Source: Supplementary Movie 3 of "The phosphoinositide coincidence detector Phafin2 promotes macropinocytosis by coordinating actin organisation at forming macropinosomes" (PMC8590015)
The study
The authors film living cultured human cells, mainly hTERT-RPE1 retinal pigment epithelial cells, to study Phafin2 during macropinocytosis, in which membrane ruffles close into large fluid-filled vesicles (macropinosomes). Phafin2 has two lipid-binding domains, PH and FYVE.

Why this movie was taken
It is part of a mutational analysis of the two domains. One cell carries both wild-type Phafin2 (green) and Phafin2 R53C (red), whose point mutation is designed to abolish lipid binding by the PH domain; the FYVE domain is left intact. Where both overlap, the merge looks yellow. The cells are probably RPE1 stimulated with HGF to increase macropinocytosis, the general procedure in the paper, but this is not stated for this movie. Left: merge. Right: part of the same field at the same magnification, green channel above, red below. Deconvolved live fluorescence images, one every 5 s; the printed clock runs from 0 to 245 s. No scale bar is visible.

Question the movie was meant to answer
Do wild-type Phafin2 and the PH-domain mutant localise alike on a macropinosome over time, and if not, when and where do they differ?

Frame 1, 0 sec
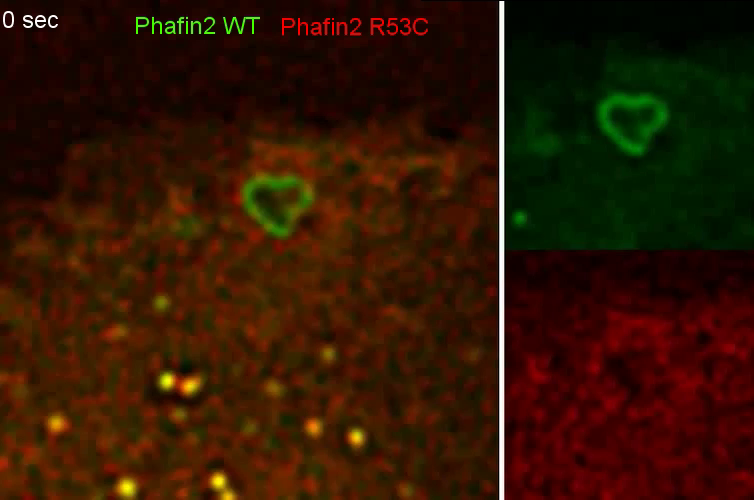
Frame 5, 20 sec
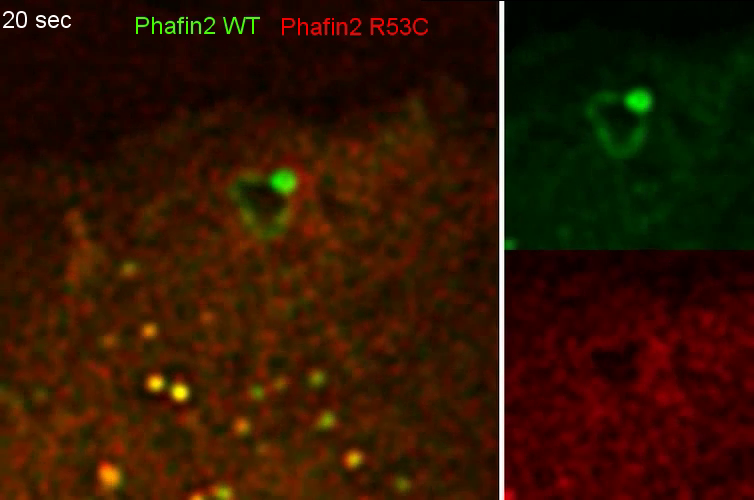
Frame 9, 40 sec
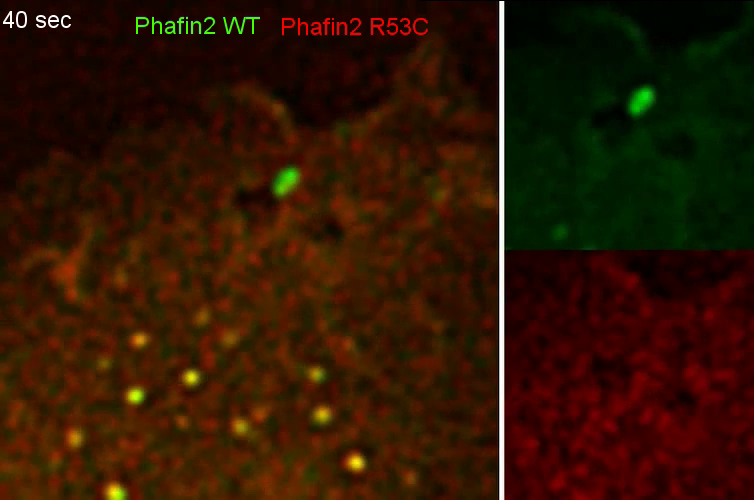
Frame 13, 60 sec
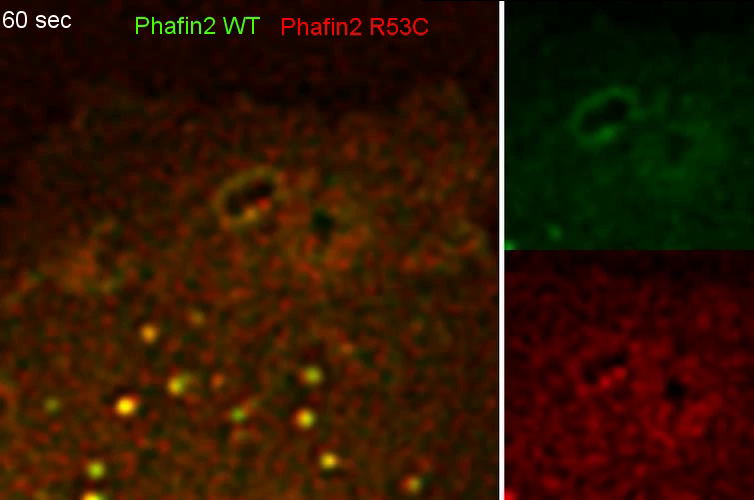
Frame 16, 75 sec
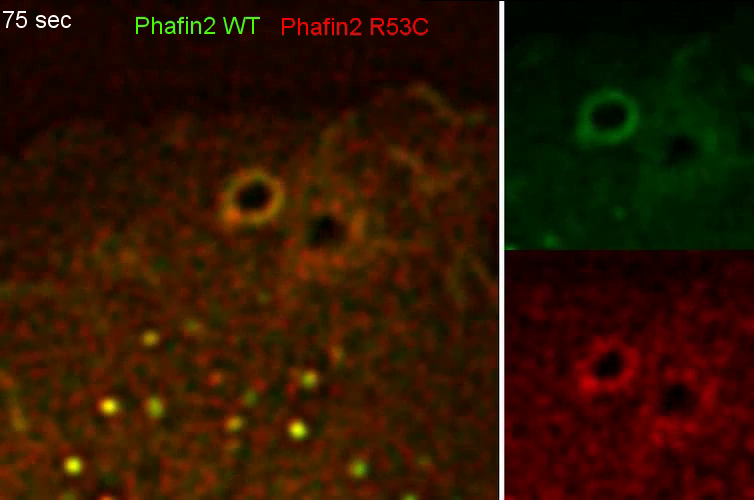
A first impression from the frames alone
First-phase wild-type coat gathers into one corner cap, then the cap vanishes in about one frame. Seen: the even wild-type rim thickens on the margin-facing side (10 s) and becomes a compact cap (20 s) while the remaining rim thins. The rim then fades to cytoplasmic level while the cap stays bright to 45 s, and only a faint remnant is left at 50 s. R53C never marks the cap. Known: the early phase needs both lipid-binding domains, but a uniform release would not predict gathering before loss. Inference: the cap could be a shrinking PH-ligand domain, a phase-like protein-lipid cluster, membrane folded by actin, the former closure site, or a small attached compartment that finally detaches or leaves focus. The abrupt end suggests a switch such as scission or rapid lipid hydrolysis rather than gradual dilution.

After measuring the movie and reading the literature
Early vesicle coat lingers in one bright corner
In one newly swallowed fluid vesicle, the first protein coat disappears from most of the surface but stays in one compact corner for about 25 seconds more before most of it goes within about five seconds; what the corner is made of was not tested in that movie.

First, what is missing: the movie has no membrane marker, no z stack and no actin or lipid probe, so the cause of the cap is untested here, and it is one vesicle.

Seen: wild-type Phafin2 first lies evenly on a heart-shaped rim. At 10 s the margin-facing side thickens, at 15-20 s a compact cap sits at the upper right, and from 30 to 40 s only the cap remains. The cap region rises from 39k to 82k while the rest of the rim falls from 118k to 56k by 20 s and 1.5k by 30 s. The cap then reads 64k, 54k, 17k and 6k at 40, 45, 50 and 55 s, so most goes in one 5 s step, not strictly one frame. It is unsaturated, and the PH mutant is not detected there.

It is not the rule. Of four vesicles followed, only this one formed a cap; the two other rims measured stayed fairly even, and one more was even by eye. The abrupt end is ordinary: both measured even rings also drop within about two frames.

One comparable spot has a membrane marker, in Movie 1. It is a separate membrane body beside its ring, well above cytoplasm (z at least 6), and its MyrPalm stays at 110-120 while Phafin2 falls from 146 to 39. There the coat leaves and the membrane stays. Against using it as a model: spot and ring both halve at 93 s, the spot then lags by only one or two 3 s frames, not 20-25 s, and it did not gather from the rim. The Movie 16 spot lasts about 15 s and also arises without gathering.

Inferred: a squeezed margin-side lobe, or a small compartment against it, that ends its first phase late (about 55%). A retained domain on one continuous membrane is the main rival (about 27%); simple folding, closure site and departure are less likely.

The source paper is close. Fig. 3c shows this cap and Fig. 1c the Movie 1 spot, both without comment, and Fig. 3d plots whole vesicles. The Discussion proposes asymmetric recruitment and release, and Fig. 8f draws Phafin2 kept on the margin-side, actin-covered part of a squeezed vesicle and absent from its inner lobe. The Phafin2-JIP4 paper concerns a later stage. What is left as new is the separate timing of cap and rim in one vesicle. The deciding test is volumetric imaging of many vesicles with membrane and actin markers, counting how many form caps.

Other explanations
(1) A retained lipid or protein domain on the same continuous membrane, as in the authors' model (about 27%). FOR: brightening begins inside the rim on the margin side; sum nearly kept to 15 s; Fig. 8f draws Phafin2 on the actin-covered, margin-side part of a squeezed vesicle and none on the inner lobe; in Movie 1 the spot holds 1.9-3.2 fold more Phafin2 per MyrPalm than the ring at 78-96 s (saturated at 87-90 s). AGAINST: 0 of 2 measured even rings show it (sector max/min 1.08-1.31 in Movie 1, 1.32-1.48 in Movie 2, no growing cap). (2) Folded membrane with unchanged coat density (about 10%). FOR: squeezing; cap about twice rim brightness. AGAINST: a fold alone would not keep coat 20-25 s longer. Untested. (3) Former closure site (about 4%): faces the margin, no marker. (4) Scission and departure, or the cap alone leaving focus (about 4%): no departing spot seen; in the Movie 1 event membrane stays; not excluded here. (5) Display or deconvolution artefact (under 1%): unsaturated, eight frames, same cap in Fig. 3c.

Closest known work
PMC8590015 (opened, the source) is the nearest: same vesicle in Fig. 3c, squeezing in Fig. 6, asymmetric release proposed in text and drawn in Fig. 8f. Left as new: only the separate time course of cap and rim in this one vesicle. PMC8325962 (opened at selected passages): JIP4 with Phafin2 on subdomains and tubules of RAB5-positive early macropinosomes; it says JIP4 does not bind Phafin2 at the nascent stage, so a different stage. PMC8355319 (not opened, openings): lattice light-sheet of formation and PI3K activity. PMC8203412 (not opened, opening): Rab10 tubules from premacropinosomes. Three searches only; absence from print is not established.

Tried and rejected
Saturation, bleaching and whole-field focus: rejected. R53C at the cap: none above noise. Abruptness as peculiar to caps: rejected, 2 of 2 even rings also drop fast. My earlier wording that the Movie 1 ring 'fades first' was too strong: both halve together at 93 s. Movie 1 ratios from a check ignored a 4-px offset and were replaced. Movie 2 tubules shorten and break to dots, one dot at a dark vesicle falling 6.6k to 1.8k between 385 and 390 s, but signal drops during shortening (43k to 18k), so not gathering. Movie 16: Lifeact channel at the spot is 94-129 against 76-80 around it, possibly bleed-through, and the tracker is valid only at 75-85 s. Needed and not possible here: membrane dye, z stack and actin on a capped vesicle; a full count of first-phase vesicles was not made.

